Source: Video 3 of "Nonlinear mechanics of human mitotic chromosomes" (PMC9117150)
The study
The authors purify native mitotic chromosomes from human cells, hold single chromosomes between two microspheres in a dual-trap optical tweezers set-up, and measure how they respond to force.

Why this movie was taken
It is part of the basic mechanical description of untreated chromosomes, here one chromosome put through three consecutive extension and retraction cycles. It comes from U2OS cells expressing BirA-TRF1, which puts biotin on the telomeres; the cells were arrested in prometaphase with nocodazole before isolation. The biotinylated ends stick to streptavidin-coated polystyrene microspheres (diameter 4.6 µm), the two large round objects in the first frame; the chromosome is held between them. Single bright-field view, no fluorescent marker shown. Force-extension curves in the study were recorded by separating the traps at a constant speed below 0.2 µm per second. The printed clock (min:sec) runs from 00:00 to 41:18 in the last usable frame. Scale bar 5 µm.

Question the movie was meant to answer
How do the length and appearance of a mitotic chromosome change when it is repeatedly pulled and released, and are the cycles alike or different?

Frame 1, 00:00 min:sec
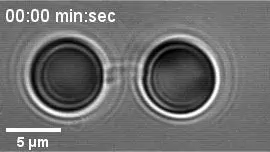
A single human mitotic chromosome, removed from its cell, hangs between two microspheres by its ends. In a nocodazole-arrested prometaphase cell it consists of two sister chromatids, still joined by cohesin at least at the centromere. From other work, condensins fold each DNA molecule into loops, topoisomerase IIα passes strands through one another and may leave entanglements, and histones and ions compact the chromatin further. This makes a body that is compact yet elastic, suited to bearing spindle forces without tearing. Here biotin on the TRF1-bound telomeres grips the streptavidin beads, so the traps pull along the chromosome's length. With no cell or spindle present, its response should come from its own architecture. Three stretch-release cycles will test whether that architecture recovers its length or is permanently rearranged.

The chromosome now appears short and close to unloaded, spanning a visible gap of only about 3 µm; the bead halos hide its ends, so its true length could be greater. It is a faint, uneven bridge, with two dark patches side by side across its width next to one bead, possibly the paired chromatid ends. It has no taut, straight outline, which fits a slack or lightly loaded state, but the image alone cannot give the force.

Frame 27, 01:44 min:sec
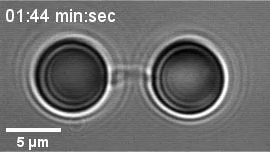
The chromosome has begun its first extension and starts to carry force almost at once. It lengthens by about 0.4 µm, some 60% of that in the first 50 seconds. At first the partner bead follows by only about a quarter of the moved bead's travel. Over the whole interval it shifts about 0.4 µm, nearly half of that bead's 0.8 µm. So there was little slack to take up, and the response is already stiffening. Probably the body aligns with the pulling axis while chromatin loops deform elastically, rather than nucleosomes or condensin links giving way.

The body now makes a straighter, more continuous bridge, and a sharp bright spot has appeared where it meets the moving bead, which fits the attachment being drawn into line, though a focus change could also sharpen it. The side-by-side patches at the other end persist, so nothing has visibly detached. The background stays still, so whole-image drift does not explain the partner's shift, but trap positions are not shown and trap drift could still mimic a transmitted pull.

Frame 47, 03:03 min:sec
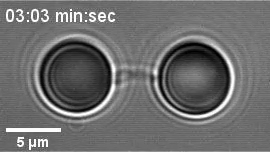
The chromosome is probably now bearing a rising load, because it resists being lengthened and drags on both attachments. Over this steady 80-second pull, the bead being drawn away travels about 0.6 µm, but the chromosome's visible span grows by only about 0.2 µm. The opposite bead follows by about 0.4 µm in the same direction. If its trap is stationary, the chromosome is pulling that bead off centre, so this sustained shift favours force transmission over the drift raised earlier, though trap positions are not shown.

Little added length for much added tension would fit the stiffening measured in the study, probably as slack sections align and the stiffer parts of the loop network take the strain. The body stays continuous and the paired patches persist at one end. A dark patch sharpens beside the bright spot at the other end, probably chromatin drawn clear of the bead. No narrowing or rupture is visible, nor does anything show nucleosomes or condensin links giving way.

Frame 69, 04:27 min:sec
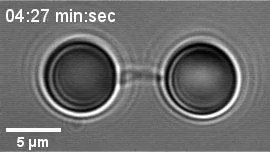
The chromosome is still loading in its first extension, taking up the pull smoothly rather than giving way. It lengthens by only about 0.2 µm, to roughly 0.85 µm more than at the start. That is a strain of some 15 to 25%, depending on how much of it the bead halos hide. The retreating bead travels about 0.6 µm and the opposite bead is drawn about 0.4 µm after it. The partner's share has edged up, from about three-fifths to about 70%, so the body is probably still stiffening as load rises.

The body now reads as a straighter, more continuous dark band, running obliquely to a dark patch at the moving bead that grows more distinct, so chromatin there is probably being drawn into line with the pull. The paired patches at the other end are less separate, perhaps as the two chromatids align. Both beads' rims also narrow as the load rises, as if the beads were shifting in depth, so focus may add to the darker band. The lengthening shows no sudden jump so far and neither end detaches, so probably the loop network is deforming while its main links hold.

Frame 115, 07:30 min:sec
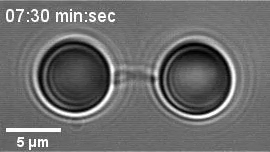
Near the top of its first extension the chromosome suddenly gives a little. Between 04:37 and 04:43 it lengthens by about 0.09 µm, several times the usual step, while its partner bead slips back about 0.02 µm although the other bead is still being pulled away. Longer yet carrying less load, it has yielded rather than stretched elastically. Probably a chromatin link let go, or one of several telomere tethers slid or broke at a bead; the view cannot tell which. The oblique dark band also looks looser afterwards, but the bridge stays continuous and holds at both ends.

It then takes up load again and reaches its peak near 05:20, about 1.1 µm longer than at the start. The moved bead reverses, travelling back about 0.9 µm, and the partner returns by about 0.7 µm, so the chromosome sheds load while shortening by less than 0.2 µm. By 07:30 its partner sits about 0.6 µm farther back than it did at the same length during the pull. If that trap is stationary, this is a large hysteresis: part of it follows from the yield, the rest probably from loops and entanglements slipping under load.

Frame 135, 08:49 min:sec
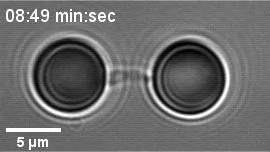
The chromosome is unloading and has begun to give back length, probably shedding force faster than it shortens. Over this slow, steady retraction the moved bead returns by about 0.6 µm and the partner bead by about 0.4 µm, so the chromosome shortens by a little over 0.2 µm. This is close to the split seen while it was being loaded, as expected for a stiff body under tension.

The partner bead is still about 0.25 µm from where it began, so some load remains. Yet at this length during the pull it stood about 0.5 µm farther forward. Read the other way, for the same partner displacement the chromosome is now some 0.3 to 0.4 µm longer than it was on the way up. If that trap is stationary, the hysteresis is clear: the yield near the peak, together with loops and entanglements rearranged under load, has left the body longer at a given force. This frame cannot say how much of that will recover. The body stays continuous and attached at both ends, without visible kinks, so there is no sign of slack yet.

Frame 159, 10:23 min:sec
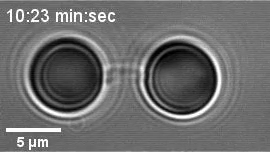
The chromosome now gives back length readily and goes slack. The moved bead returns by about 0.75 µm and its partner by only about 0.3 µm, so the body shortens by roughly 0.45 µm. About 60% of the retraction goes into shortening, against under 40% before. Toward the end the partner hardly moves at all, as if almost no tension still reached it. A body that is stiff under load and soft near rest would do this.

Near the moved bead, the dark patch and bright spot fade into the halo, probably as chromatin shortens back toward the bead, and the body looks less like a taut band. The paired patches persist.

The partner comes back to its starting place while the chromosome is still 0.35 to 0.4 µm longer than at the start, and then settles only about 0.05 µm beyond it. If its trap is stationary, the load is gone before the original length is regained. That fits a body left longer by the first pull, although loops that refold slowly could make up part of the difference.

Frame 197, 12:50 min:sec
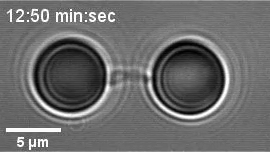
The chromosome has stopped shortening and entered its second extension, but it takes up load later than it did the first time. The retraction brings it to within about 0.1 µm of its starting length near 10:44, slack enough that the partner bead stays at rest. Pulled again, it lengthens by about 0.3 µm or more before the partner begins to follow noticeably, whereas in the first pull that took less than 0.1 µm. At the same partner displacement the chromosome is now about 0.25 µm longer than before. If that trap is stationary, the first pull left a lasting elongation, in the chromatin or at an attachment, which returning the beads to their starting separation hides as slack.

After 12:03 the moved bead travels about 0.35 µm more and the partner follows by about 0.2 µm, so the response stiffens again. Probably slack chromatin aligns first and the loop network then bears the load.

The bright spot and dark patch at the moved bead reappear as the pull grows, so this end realigns much as in the first cycle, and both ends hold.

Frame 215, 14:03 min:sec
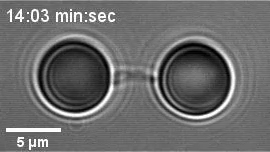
The chromosome is well into its second extension and transmits most of the pull, but less load at a given length than in the first. Over about 70 seconds of steady pulling, the moved bead retreats by about 0.6 µm and the partner follows by about 0.35 µm, so the chromosome lengthens by a little over 0.2 µm.

That split is close to the one in the first pull at similar load. The position of the response has changed, though: at this length the partner stands only about 0.65 µm from its start, against about 1.1 µm before. The chromosome has to be about 0.25 µm longer to move its partner equally far. If that trap is stationary, the stiffness of the loaded body is much the same but its slack length has grown. A yielded link or a slid attachment would add length in this way without weakening the rest of the network; general softening should have changed the split as well.

The dark patch at the moved bead sharpens again, as in the first pull, while the paired patches persist at the other end. Both attachments hold, and no sudden lengthening suggests another broken link.

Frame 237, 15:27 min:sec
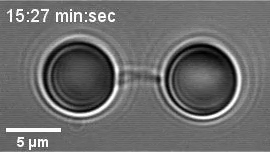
The chromosome keeps loading through its second extension and stiffens further, passing most of the pull to its other attachment. The moved bead retreats steadily by about 0.6 µm and its partner follows by about 0.4 µm, so the chromosome lengthens by only 0.15 to 0.2 µm. The partner's share is now over 70%, against about three-fifths in the previous interval. It is now about 1 µm longer than at the start, just short of its first peak, and it gets there without a jump, detachment or local thinning.

It passes without a step through the load at which it gave way in the first pull. Probably the link or tether that yielded then no longer carries load, and the remaining loop network deforms with its main links holding. At equal length the partner still lags its first-cycle position by about 0.2 µm.

The body becomes a more continuous dark band, its dark patch at the moved bead sharpens, and the paired patches at the other end become less separate, as near the first peak. This recurrence under load favours reversible alignment of the chromatids, though focus or halo overlap could contribute.

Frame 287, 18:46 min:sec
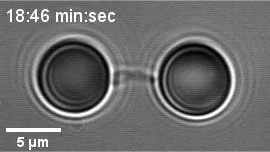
The chromosome passes its second peak and begins to relax, again keeping most of its length while it probably sheds load. Until about 16:30 it stretches by only about 0.1 µm, to about 1.1 µm above its starting length, as the moved bead retreats almost 0.4 µm and its partner follows by 0.25 to 0.3 µm. Loading runs smoothly beyond the partner position at which it gave way in the first pull. Retraction then brings the moved bead back by about 0.95 µm and the partner by about 0.75 µm, so the chromosome is about 0.2 µm shorter than at the peak.

The partner now sits about 0.2 µm farther back than at this length during this pull, against about 0.6 µm after the first peak. The loop is much narrower this time. If its trap is stationary, most of the first cycle's dissipation was a one-time yield, and the smaller remainder may come from loops or entanglements that slip under load and reset.

The two peaks match within about 0.05 µm in both length and partner position, both ends hold, and the paired patches become more distinct again.

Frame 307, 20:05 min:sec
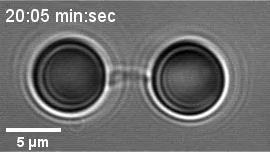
The chromosome continues to unload in its second retraction, probably losing force faster than length. During a smooth return of the moved bead by about 0.6 µm, the partner recedes by about 0.4 µm, so the chromosome shortens by about 0.25 µm. At the same stage of the first retraction the split was the same, and at equal length the partner stood within about 0.05 µm of its present place. The two retractions therefore retrace each other, although the two pulls did not. If the partner's trap is stationary, the chromosome that comes down from the second peak is mechanically the same as the one that came down from the first, so the second pull added little further change.

The dark patch at the moved bead becomes less distinct, and the body looks more uneven, less like a taut band. Probably loops aligned by the pull are starting to relax sideways, although focus could contribute. The paired patches persist at the other end and both attachments hold. No sudden recoil suggests a broken link; the easier shortening seen near rest last time has not yet appeared.

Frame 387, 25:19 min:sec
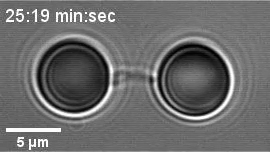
The chromosome has completed its second retraction and entered a third extension, again soft when short and stiff when long. Up to about 21:45 it shortens by roughly 0.6 µm, with most of the moved bead's late travel going into shortening, and then rests slack at its first-cycle minimum, within about 0.1 µm of its starting length. Once pulled again, it first lengthens by about 0.4 µm by 23:35 while the partner bead barely moves. From then to 25:19 the moved bead travels about 0.8 µm and the partner follows by nearly 0.5 µm, probably because slack has gone and the loop network bears the load.

This pull almost retraces the second. At equal partner displacement the chromosome is only about 0.04 µm longer than then, a small further shift beside the 0.25 µm left by the first cycle. At this length during the retraction the partner sat only about 0.1 µm farther back. If its trap is stationary, the cycles are settling into a narrow, repeatable loop.

The bright spot and dark patch at the moved bead fade near rest and return under load, fitting reversible alignment. Both attachments hold.

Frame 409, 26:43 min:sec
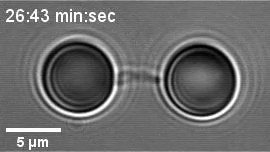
The chromosome continues into the stiff part of its third extension, passing most of the pull to its other attachment. During this steady 84-second pull, the moved bead retreats by about 0.6 µm and its partner follows by about 0.4 µm, so the chromosome lengthens by only 0.15 to 0.2 µm, to about 1 µm more than at the start.

That split matches the second pull at this length, and at equal length the partner stands within about 0.1 µm of where it stood then, though still 0.25 to 0.3 µm short of the first pull. If the partner's trap is stationary, one more cycle has changed the loaded loop network very little. Probably condensin links and entanglements still carry the load, although this view cannot separate their contributions.

The dark patch at the moved bead becomes more distinct again, fitting chromatin drawn clear of the bead. The paired patches persist at the other end, both attachments hold, and no jump suggests a broken link.

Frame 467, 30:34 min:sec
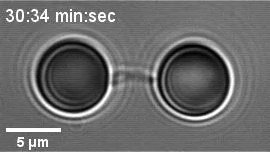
The chromosome reaches its third peak and starts to relax, again probably shedding force faster than length. It stretches by only about 0.1 µm more, to about 1.1 µm above its starting length near 28:02, as the moved bead retreats 0.4 to 0.45 µm and its partner follows by about 0.3 µm. Retraction then returns them smoothly by about 1.0 and 0.8 µm, so the chromosome shortens by about 0.2 µm.

The partner now sits only about 0.15 µm farther back than at this length during the pull. The offset has shrunk from about 0.6 µm after the first peak to 0.2 and now 0.15 µm. If its trap is stationary, the first cycle dissipated far more energy than either later one. That fits links or tethers that yield once and stay yielded, with a smaller part, probably loops and entanglements slipping and resetting, that recurs.

The second and third peaks agree within about 0.01 µm in length and partner position, so loading at this scale no longer visibly changes the chromosome. Both attachments hold, the body remains continuous, and no sudden recoil suggests a broken link.

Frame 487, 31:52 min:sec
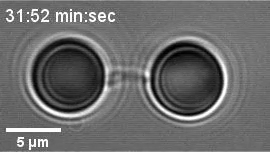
The chromosome continues its third unloading, shortening slowly while probably losing much of its tension. As the moved bead returns smoothly by about 0.6 µm, its partner recedes by a little over 0.35 µm, so the chromosome shortens by about 0.25 µm. This is nearly the same split as at this stage of the first and second retractions, and at equal length the partner stands within about 0.05 µm of where it stood in the second. If the partner's trap is stationary, the chromosome follows almost the same unloading path each time, so its loaded loop network has not visibly softened since the first peak.

The dark patch at the moved bead becomes less distinct and the body looks more uneven, as in the earlier retractions. Probably aligned loops are beginning to relax sideways, although overlap with the bead's halo could also hide the patch. The paired patches persist at the other end and both attachments hold. No abrupt recoil suggests a broken link, and the partner has not quite reached rest, so the chromosome is not yet slack.

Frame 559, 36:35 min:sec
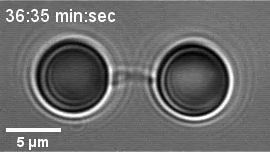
The chromosome completes its third recovery, then enters another extension, beyond the three cycles described in the background. Up to about 33:27 it softens as it relaxes: the moved bead returns by about 0.75 µm while its partner recedes only about 0.2 µm and comes to rest, and the chromosome shortens by about 0.55 µm. It ends slack and within about 0.1 µm of its starting length, as after the first two retractions. Because the traps set that end point, the match does not by itself show recovery. The better test is where load returns.

Pulled again, it first lengthens by about 0.4 µm to 35:01, with the partner shifting only about 0.1 µm. It then passes more than half of the pull on as it gains another 0.35 µm. The partner begins to follow at the same length as in the third pull, within about 0.02 µm. So there is no evident progressive elongation beyond that left by the first cycle. Probably slack chromatin realigns before the loop network takes the load, and the returning dark patch at the moved bead fits that.

At equal length the partner stands less than 0.1 µm ahead of its place in the retraction just ended, so little energy is now lost.

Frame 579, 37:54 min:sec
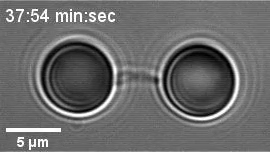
The chromosome, now in its fourth extension, keeps the same stiff response as in the second and third, lengthening only slightly while it passes most of the pull to its other attachment. During a steady 79-second pull, the moved bead retreats by almost 0.6 µm and its partner follows by about 0.4 µm, so the chromosome lengthens by about 0.15 µm, to about 1 µm above its starting length. At equal length the partner stands within about 0.05 µm of its third-pull position. If its trap is stationary, the chromosome has settled: whatever gave way in the first pull is not being lost further. Gradual loss of load-bearing condensin links should have shifted this pull to greater lengths, although a loss worth a few hundredths of a micrometre would be hard to tell.

The dark patch beside the moved bead sharpens and the body becomes a more continuous band, while the paired patches at the other end look less separate, as near the first two peaks. Probably chromatin is again being drawn into line reversibly, though halo overlap may contribute. Both attachments hold, with no sudden lengthening, and reversal has not yet begun.

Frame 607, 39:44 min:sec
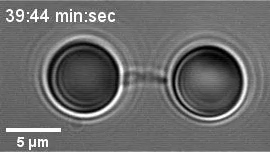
The chromosome is pulled past its earlier peaks and its stiff response holds. Over 110 seconds of steady pulling, the moved bead retreats by about 0.8 µm and its partner follows by about 0.6 µm, so the chromosome lengthens by only about 0.2 µm. Near 39:13 it passes the length at which the second and third pulls were reversed, and by 39:44 it is almost 0.1 µm longer, about 1.2 µm above its start. Its partner stands 0.1 to 0.2 µm farther forward than at any earlier peak. If that trap is stationary, the chromosome now carries more load than at any time before. The same loop network is probably meeting it, with condensin links and entanglements largely holding, since a failing network should have stretched farther for a similar pull.

The dark patch at the moved bead is sharp and the body continuous, without narrowing or a sudden jump, and both attachments hold. The paired patches at the other end can still be told apart, so their merging is not a reliable sign of load. Reversal has not begun.

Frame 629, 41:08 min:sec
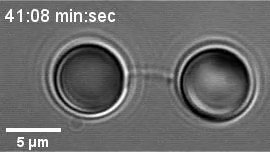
The chromosome is being pulled well beyond its earlier peaks and still passes most of that pull on. Up to 40:21 it lengthens by about another 0.15 µm. For one 5-second step just after 39:44 the partner bead stalls while the chromosome gains about 0.05 µm, perhaps a small yield at this new load, and then it follows again. By 41:08 the moved bead has travelled roughly 0.7 to 0.8 µm and the partner about 0.5 µm, to nearly 2 µm from its start. If that trap is stationary, the load is now by far the highest of the movie.

From about 40:05 the chromosome fades step by step, until it is a faint thread whose paired patches can no longer be told apart. The moved bead's pattern changes over the same minute, and both beads swing sideways off the pulling axis, by about 0.4 µm and 0.2 µm. They are probably being drawn out of their traps and out of focus, a likelier cause of the fading than decompaction or real thinning, and the last lengths are uncertain. A bridge still reaches both beads, so neither end has visibly detached.

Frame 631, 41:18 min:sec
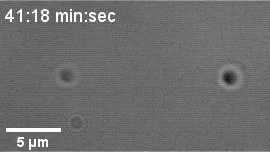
The chromosome can no longer be followed. Within 10 seconds it and both beads vanish from view, so this interval says nothing direct about its length or whether it broke. Losing both beads together fits an assembly that left the traps still joined better than a chromosome that snapped, since snapping should let each bead recoil to its own trap. The sideways swing and fading just before fit the start of such an escape. Deliberate release or flow could also have removed them.

Two small dark spots remain, each roughly 1 to 2 µm outward from where a bead centre was. One lies within about 0.1 µm of the place where the partner bead came to rest whenever the chromosome was slack. If the spots mark the traps, which is a guess, the partner's trap never moved and the chromosome's tension had been drawing both beads inward, perhaps until the traps could not hold them.

The earlier record stands: a first pull in which the chromosome yielded and was left about 0.25 µm longer at equal load, then cycles that nearly retrace one another.

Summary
A mitotic chromosome is a compact, elastic body. From other work, human chromosomes are soft at small extensions and stiffen as force rises (PMC9399103), with condensin-organised loops and DNA entanglements probably providing much of the resistance. Here one chromosome transmitted pull between its telomere attachments through three cycles and part of a fourth. It lengthened by about 1.1 µm by 05:20, 16:30 and 28:02, and returned each time to within 0.1 µm of its starting length (10:44, 21:45, 33:27). When short it lengthened readily while the partner bead stayed at rest; when long it passed 60 to 80% of the pull on, as expected for stiffening. Near the top of the first pull, at 04:37 to 04:43, it gave way by about 0.09 µm, and afterwards needed about 0.25 µm more length to carry the same load. The fourth pull went beyond the earlier peaks, and by 41:18 chromosome and beads had gone.

Against the scale bar the beads look about 6.5 µm wide, not 4.6; in Video 2 they measure near 4.6 to 5 µm. Either halos hide up to 2 µm of chromosome or this bar makes every length about 1.4 times too large. The peak strain is then roughly 20 to 30%.

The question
The movie answers it, with one caveat: force is not shown, so the partner bead's displacement stands in for it. The cycles are not all alike. The first extension differs: at the same length it displaced its partner up to 0.5 µm farther than later pulls did (compare 03:03 or 04:27 with 14:03). It contains the one clear yield, and its loop is wide, about 0.6 µm in partner position. From the first retraction on, the curves nearly coincide: the second to fourth pulls differ by about 0.04 µm or less in length at equal load, and the loop narrows to about 0.2 µm and less. Regaining the starting length does not mean full recovery, because the traps set it and the chromosome was slack there. In the HCT116 control of Video 4, two successive pulls agree within about 0.04 µm, so so large a first-pull shift is not inevitable. Appearance changed reversibly: straighter, darker and more continuous under load, uneven and faint near rest. The beads' rims change with load too, so focus contributes to that.

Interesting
First, the first-pull yield. One of several telomere tethers may have slid or broken, or chromatin links may have let go once and not re-formed. Confidence that it happened is high; confidence in its site is low. Chromosomes in a similar set-up repeated consistently up to 150 pN (PMC12246412), so the yield may need higher load. Fluorescent telomeres and marks along the body, imaged through a first pull with calibrated force, would show where the length comes from; a long rest before a second pull would test recovery.

Second, the ends differ: paired patches persist at one, while a single patch appears under load at the other. The two chromatids may be attached or loaded unequally, and a lost tether at one of them would also fit the yield. Confidence is low because of halos and focus. Labelled chromatids would tell.

Third, one dark spot at 41:18 lies within about 0.1 µm of where the partner bead rested when the chromosome was slack. If it marks that trap, the trap was stationary and the bead was pulled almost 2 µm from it before both were lost, so the chromosome and its attachments perhaps outlasted the traps. Related traps with 4.47 µm beads hold about 400 to 600 pN (PMC13658011). A small particle or deliberate release could also explain it. Trap-position and laser records would decide.

